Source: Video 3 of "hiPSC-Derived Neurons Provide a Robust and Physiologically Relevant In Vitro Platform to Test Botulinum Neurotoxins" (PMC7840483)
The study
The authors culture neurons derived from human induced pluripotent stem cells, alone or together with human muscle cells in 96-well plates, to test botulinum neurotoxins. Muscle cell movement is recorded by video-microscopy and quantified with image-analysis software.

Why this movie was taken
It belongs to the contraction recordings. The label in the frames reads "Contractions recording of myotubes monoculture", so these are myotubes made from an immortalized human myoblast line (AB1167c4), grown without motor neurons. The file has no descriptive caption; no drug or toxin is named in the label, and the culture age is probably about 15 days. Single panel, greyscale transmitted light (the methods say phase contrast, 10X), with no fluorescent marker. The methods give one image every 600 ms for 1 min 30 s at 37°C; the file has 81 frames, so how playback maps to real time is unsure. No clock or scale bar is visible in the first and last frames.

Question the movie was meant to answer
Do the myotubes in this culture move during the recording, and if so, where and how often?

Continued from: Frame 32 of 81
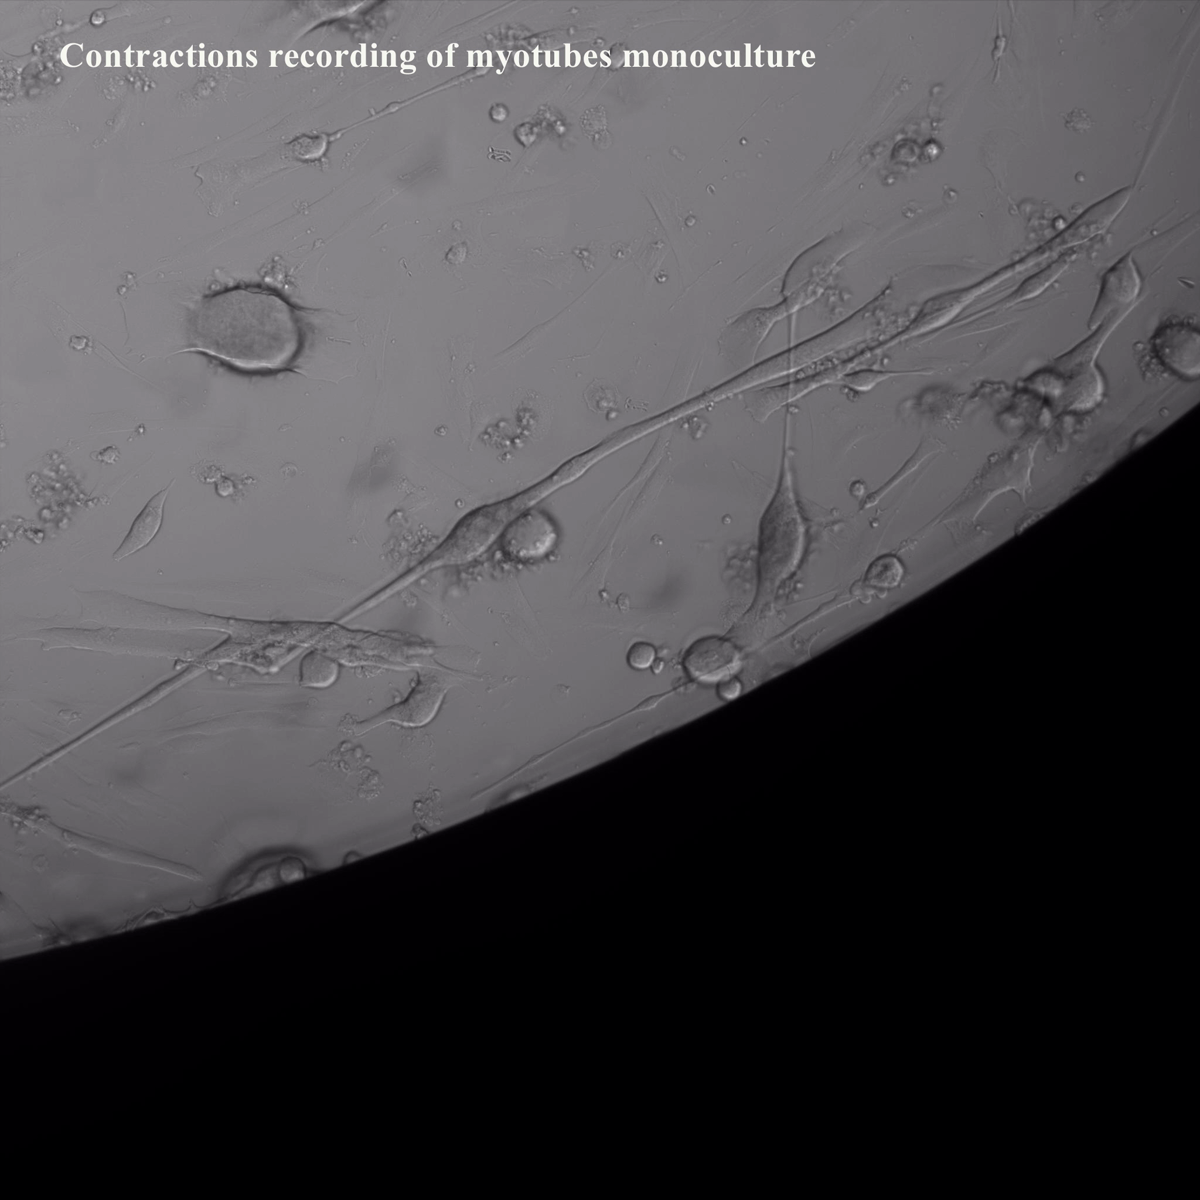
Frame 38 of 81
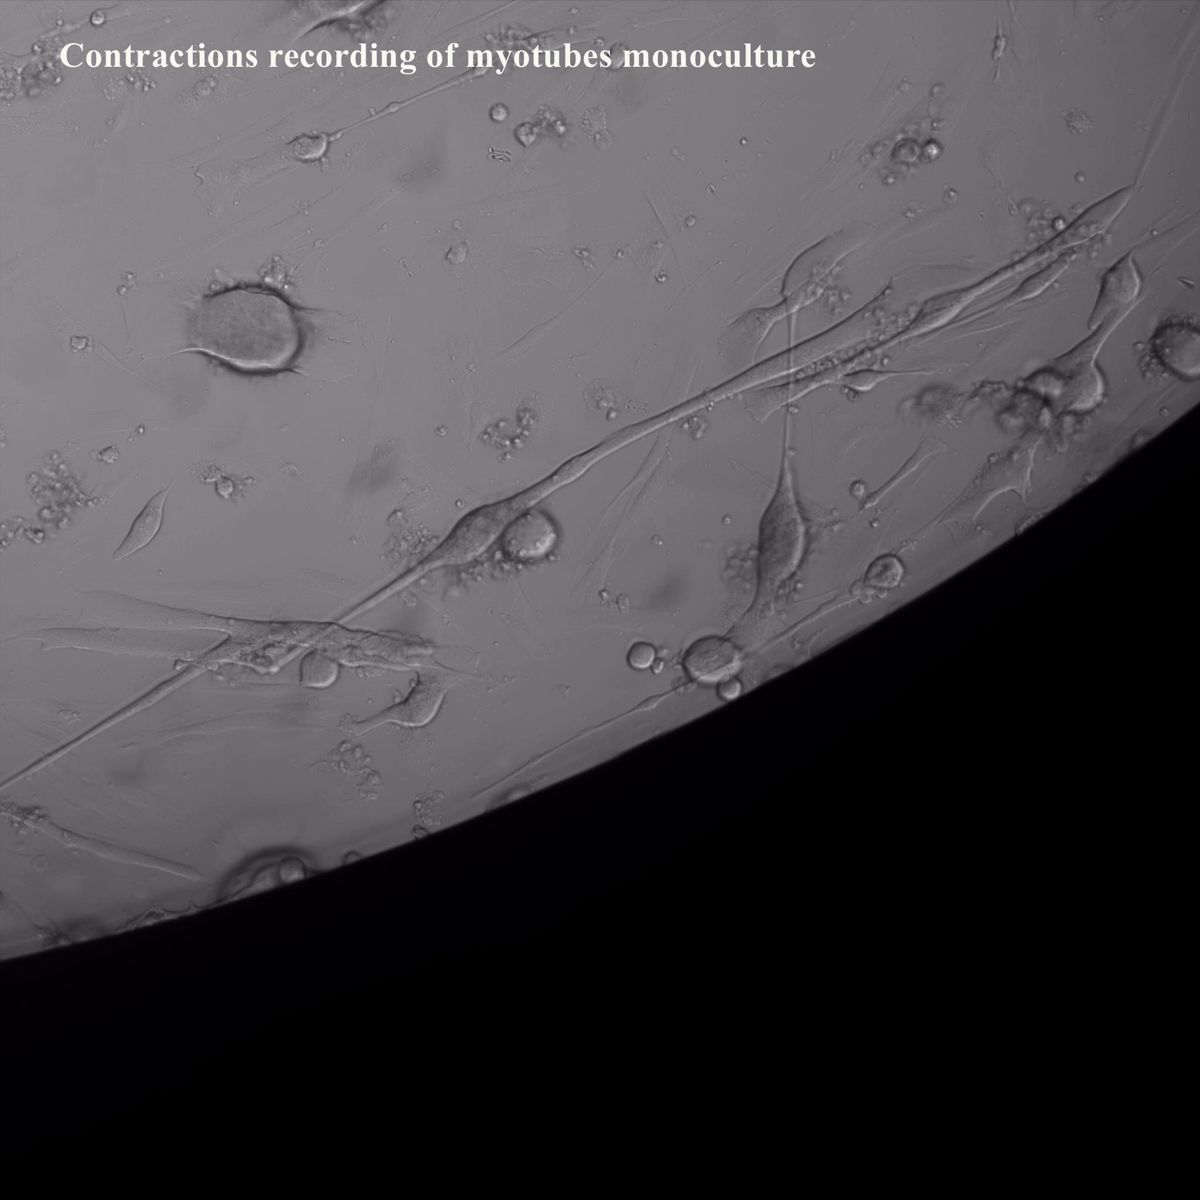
The myotubes stay at rest through six more images, with no shortening in the long myotube or the cells bundled near its far end. Just beyond that bundle, the spindle-shaped cell's fine process reaches a thin flat cell with an arched free edge. In other adherent cells, such arcs are typically held by actin-myosin tension between adhesions. The arch keeps its curve and the process stays straight, so no added pull is visible on either side of the myotube.

Across the same images the lobed body near the wall keeps changing: the bulge that had begun to spread widens into a broad, angular flap, and the dome on its lower edge flattens. These shape changes over seconds suggest that the cell still has fluid pressure and a remodelling cortex. They also narrow what the myotubes lack: non-muscle actin-myosin is probably working elsewhere in the well, so a general arrest of motor activity is an unlikely reason for the stillness.

The nerve-free baseline is now quiet for about 22 seconds, if each frame is one 600 ms image. This still cannot separate muscle cells that lack a trigger from ones too immature to contract; a depolarising stimulus would be needed to tell them apart.

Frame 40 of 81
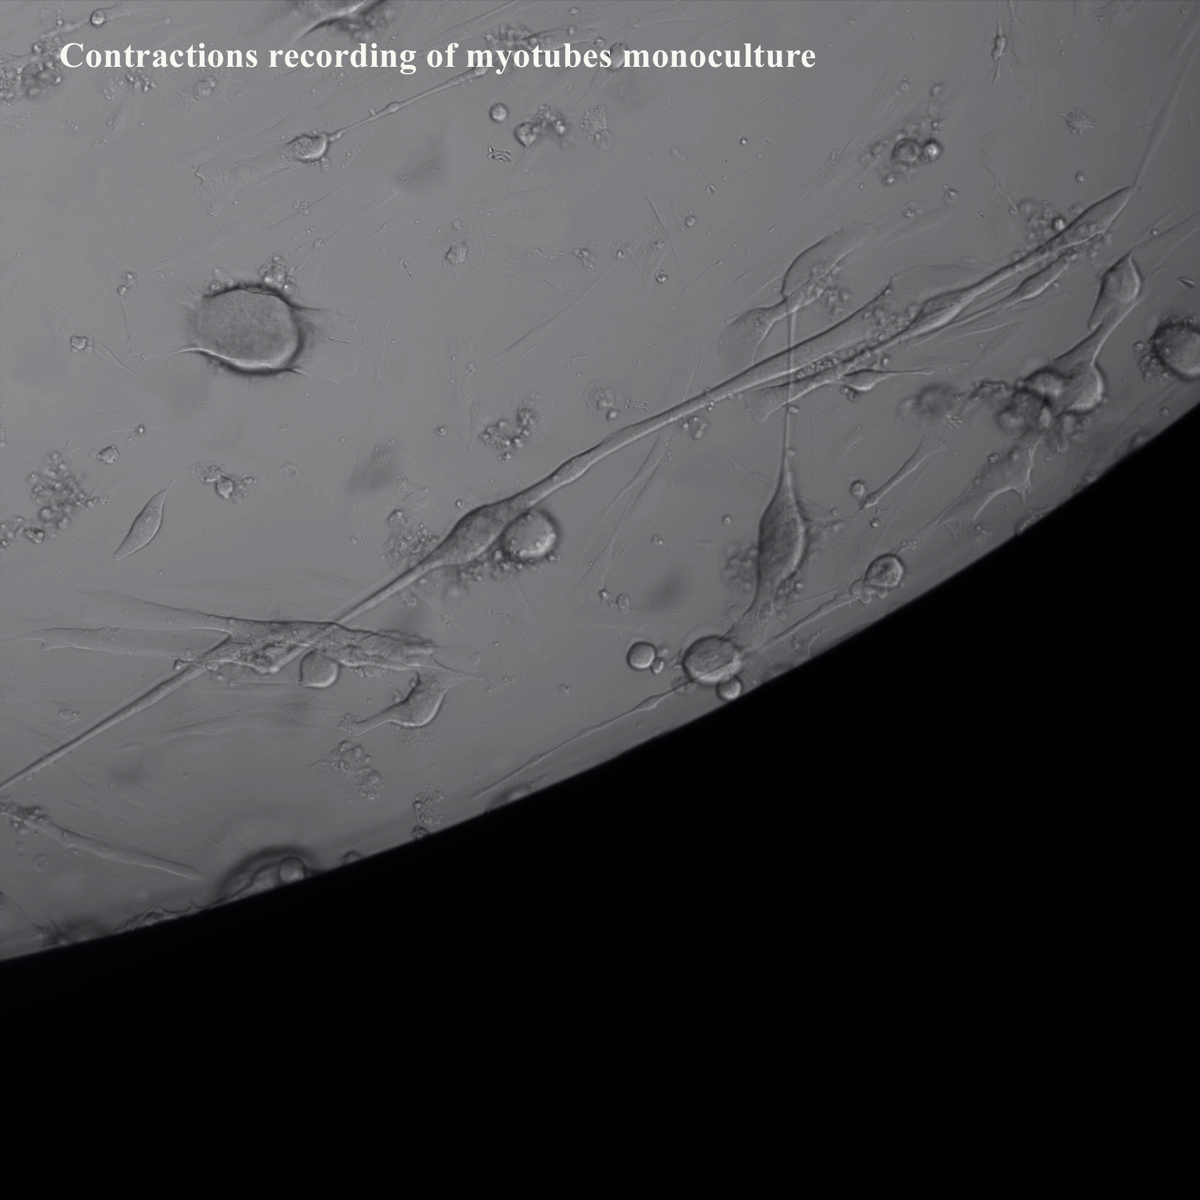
The myotubes stay at rest over these two further images. The long myotube's swelling, its smaller bulge and the rounded body beside it keep their spacing, and the large rounded body farther from the wall keeps its outline and tapered edge strands, so no cell shortens or tugs on its attachments.

At the midpoint of the movie, the nerve-free baseline has been quiet for about 23 seconds, if each frame is one 600 ms image. If twitches came at random and lasted long enough to be caught, a myotube averaging one every eight seconds or faster would very probably have shown one by now, whereas one firing once or twice a minute could easily still be silent. Frequent spontaneous calcium release strong enough to drive contraction is therefore unlikely in these cells, but sparse activity remains open.

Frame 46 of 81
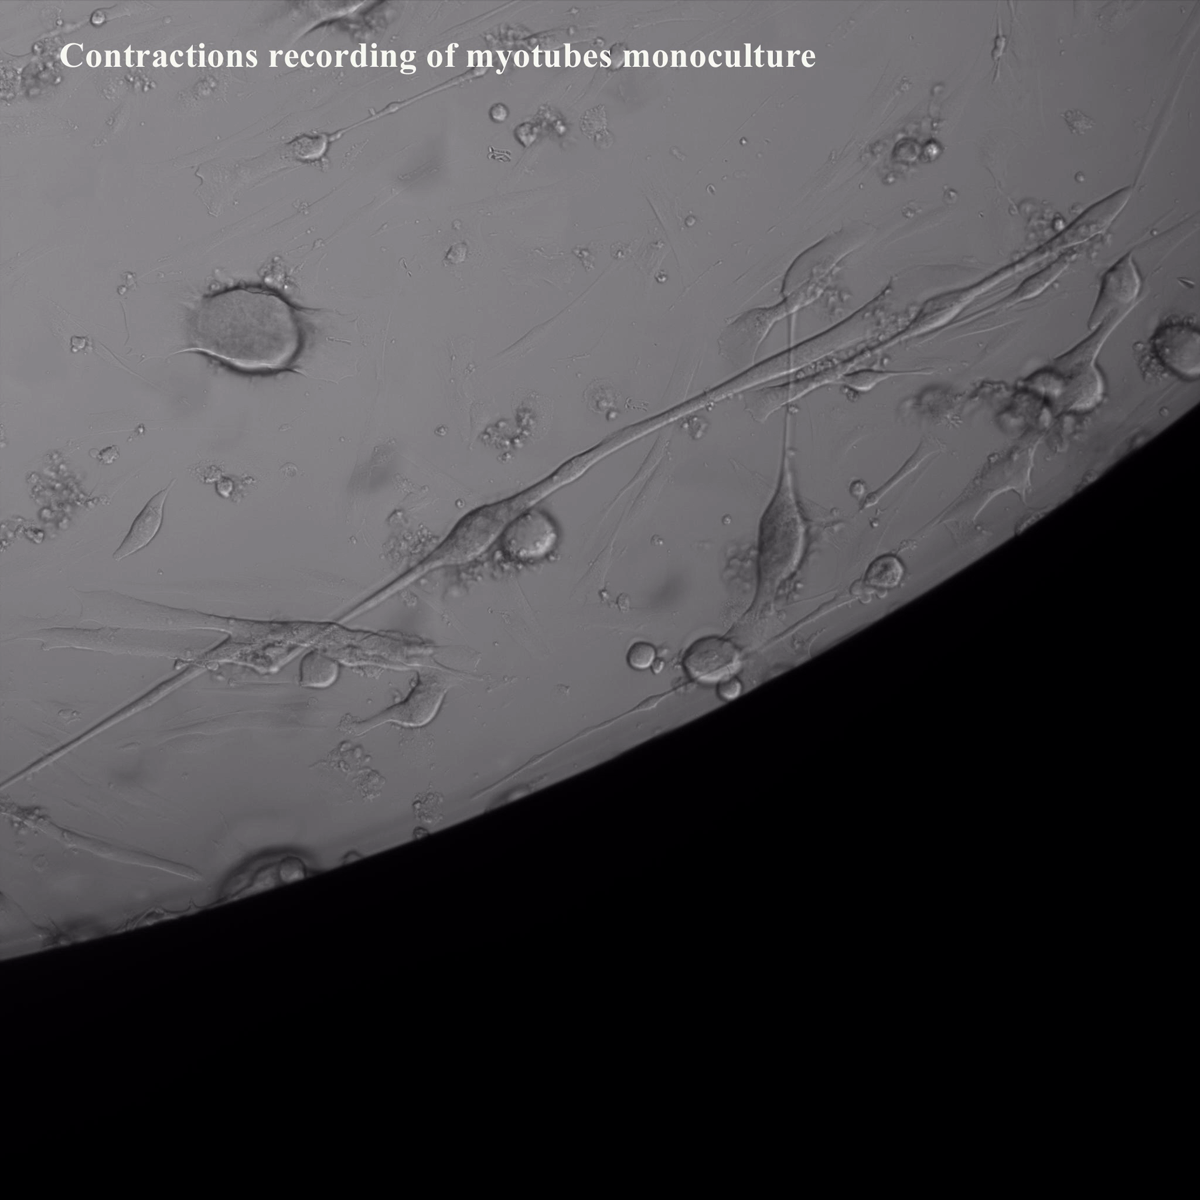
The myotubes stay at rest through six more consecutive images. The long myotube keeps its line and its swelling stays against the rounded body, while the spindle-shaped cell's process remains straight where it crosses the myotube. Farther from the wall, the large rounded body keeps its edge strands and the small spindle-shaped cell keeps its tapered ends, so neither retracts or shortens.

The nerve-free baseline is now quiet for about 27 seconds, if each frame is one 600 ms image. How far this speaks for the whole culture depends on how many cells here could contract. Only the long myotube and perhaps the slender cells bundled with it look like good candidates; thin flat cells and small spindles, if they are unfused myoblasts, probably lack organised sarcomeres and would not twitch anyway. The stillness is therefore strongest as evidence about those few myotubes, and a denser field might behave differently.

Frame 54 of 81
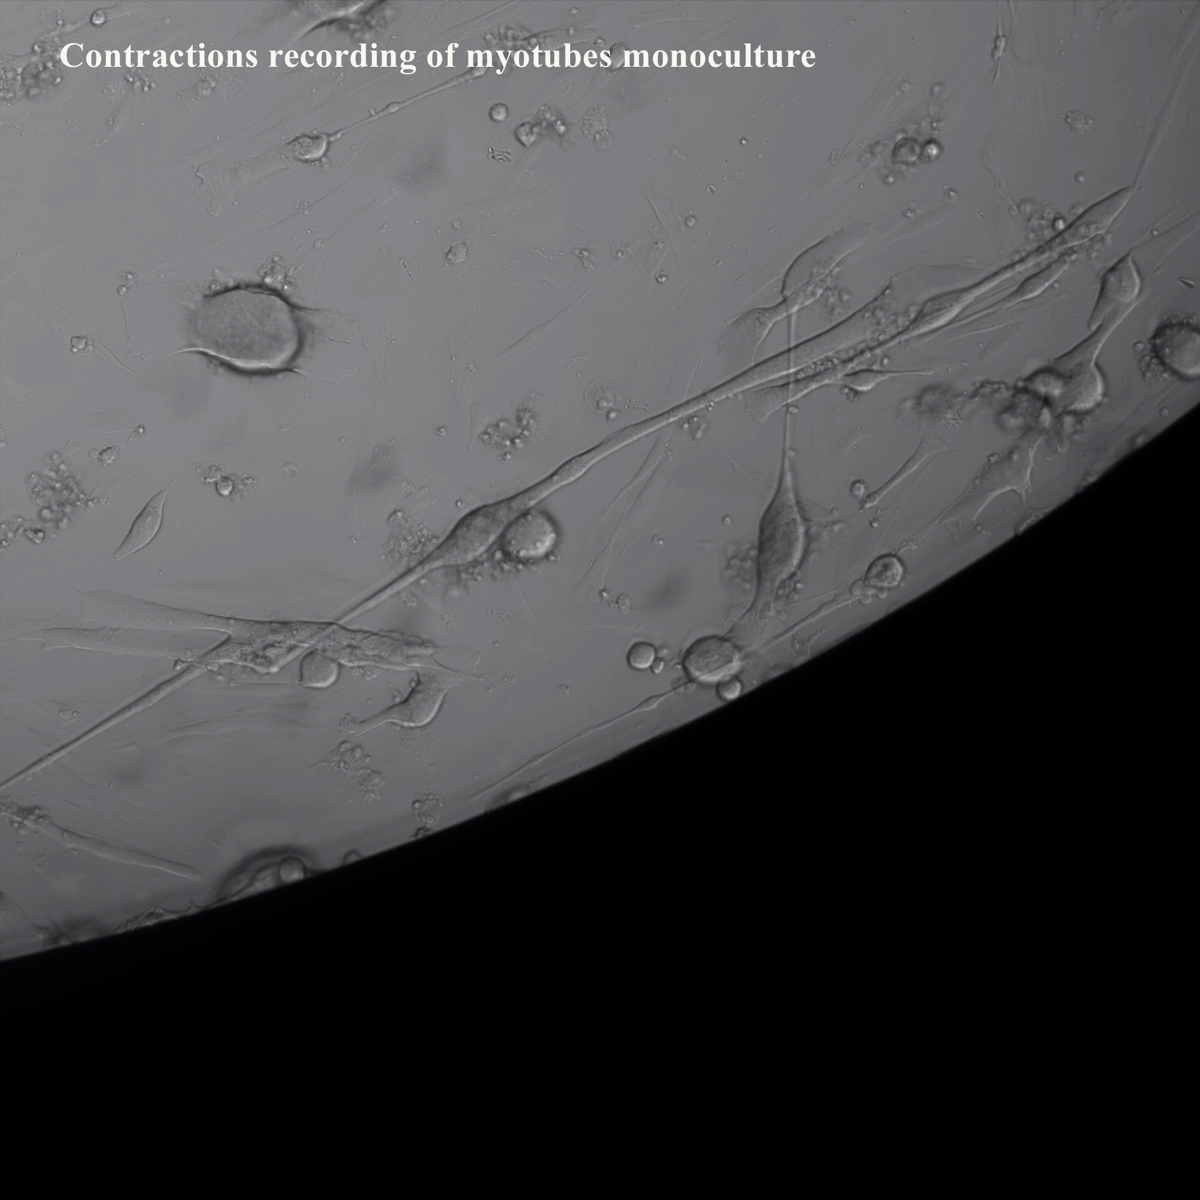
The myotubes stay at rest through this stretch, with no shortening in the long myotube or the slender cells bundled beside it. Near the well wall, the spindle-shaped cell keeps its body outline and straight process. The rounded cell at the end of the thin process and the arched edge of the flat cell also hold, so no pull reaches these light, easily moved structures. Blebbing continues apart from them: the fringe beneath the flat, overlapping cells pushes out rounded lobes, and the dark body at the wall shrinks back from the rounded cap it had formed, as a bleb does when its cortex pulls it in.

Membrane state offers another possible reason for the myotubes' silence. In other human muscle cultures, young myotubes can rest at a less negative voltage than mature fibres, which inactivates many sodium channels and makes action potentials hard to start. These cells might therefore be poorly excitable rather than simply lacking a nerve, but voltage is not measured here.

The nerve-free baseline now spans about 32 seconds, if each frame is one 600 ms image, with no visible contraction; rare, brief twitches remain possible.

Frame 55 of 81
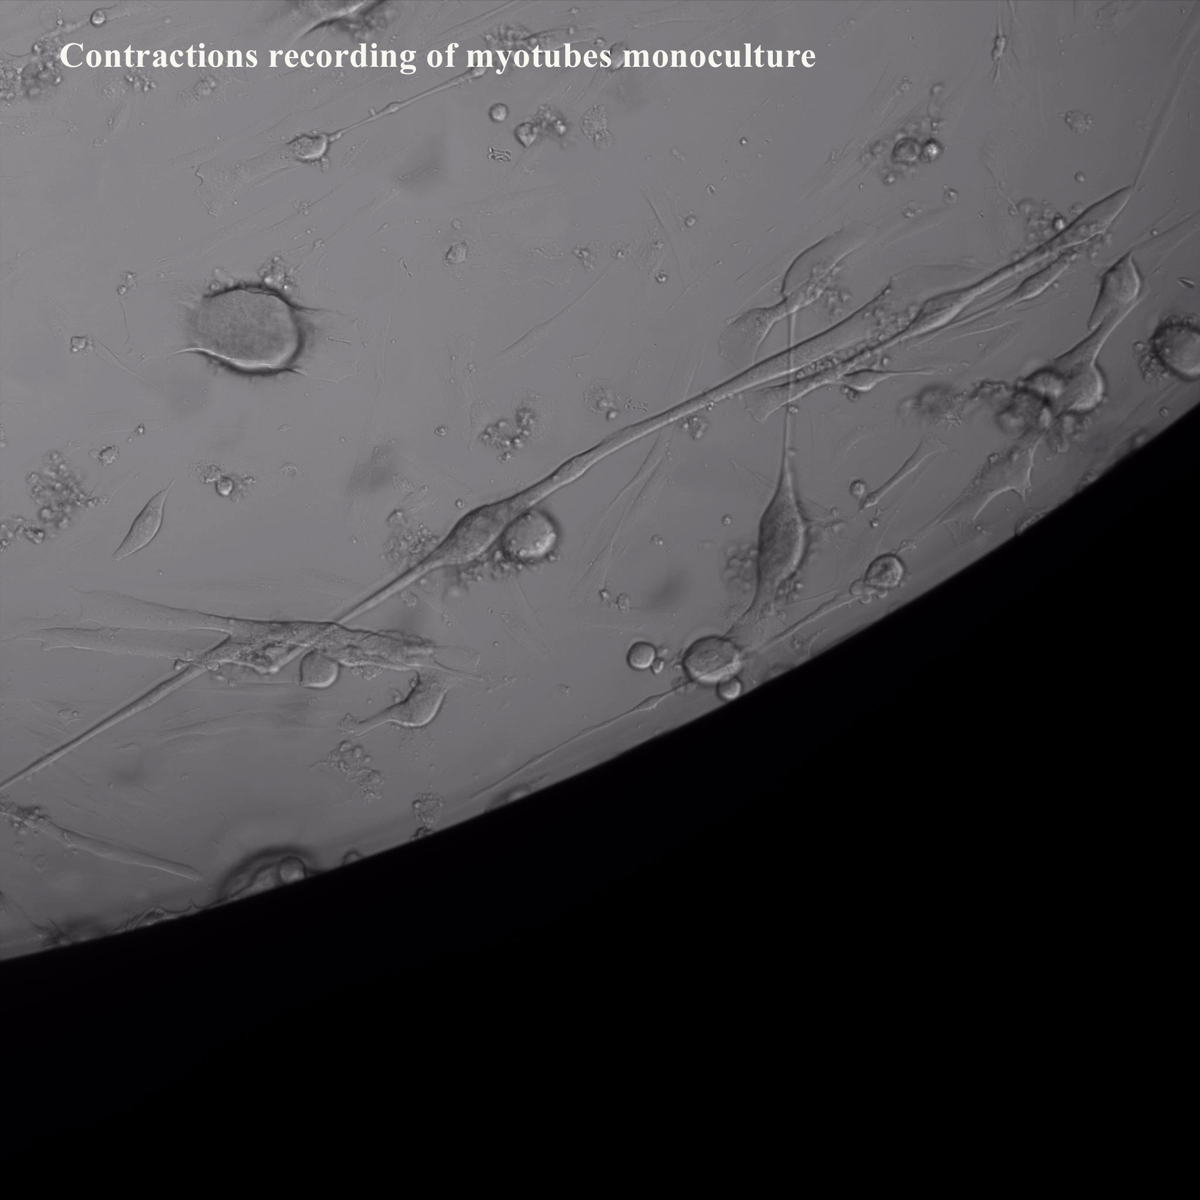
The myotubes stay at rest across this single-image step, with no shortening in the long myotube or in the spindle-shaped cell near the well wall. That cell's body keeps its outline, and the short, fine strands along its side, which may be retraction fibres or small adhesions, neither stretch nor slacken, so its cortex shows no sudden pull.

The rounded cell by the wall carries a cluster of small spherical bulges at its base. They could be blebs, where membrane has lifted off the actin cortex, or attached remnants of dead cells; they keep their size here, but about 0.6 seconds is too short to tell a live bleb from a settled one.

For contraction, this adds one more quiet sample to the nerve-free baseline, and the balance between the missing trigger, poor excitability and immature sarcomeres is unchanged.

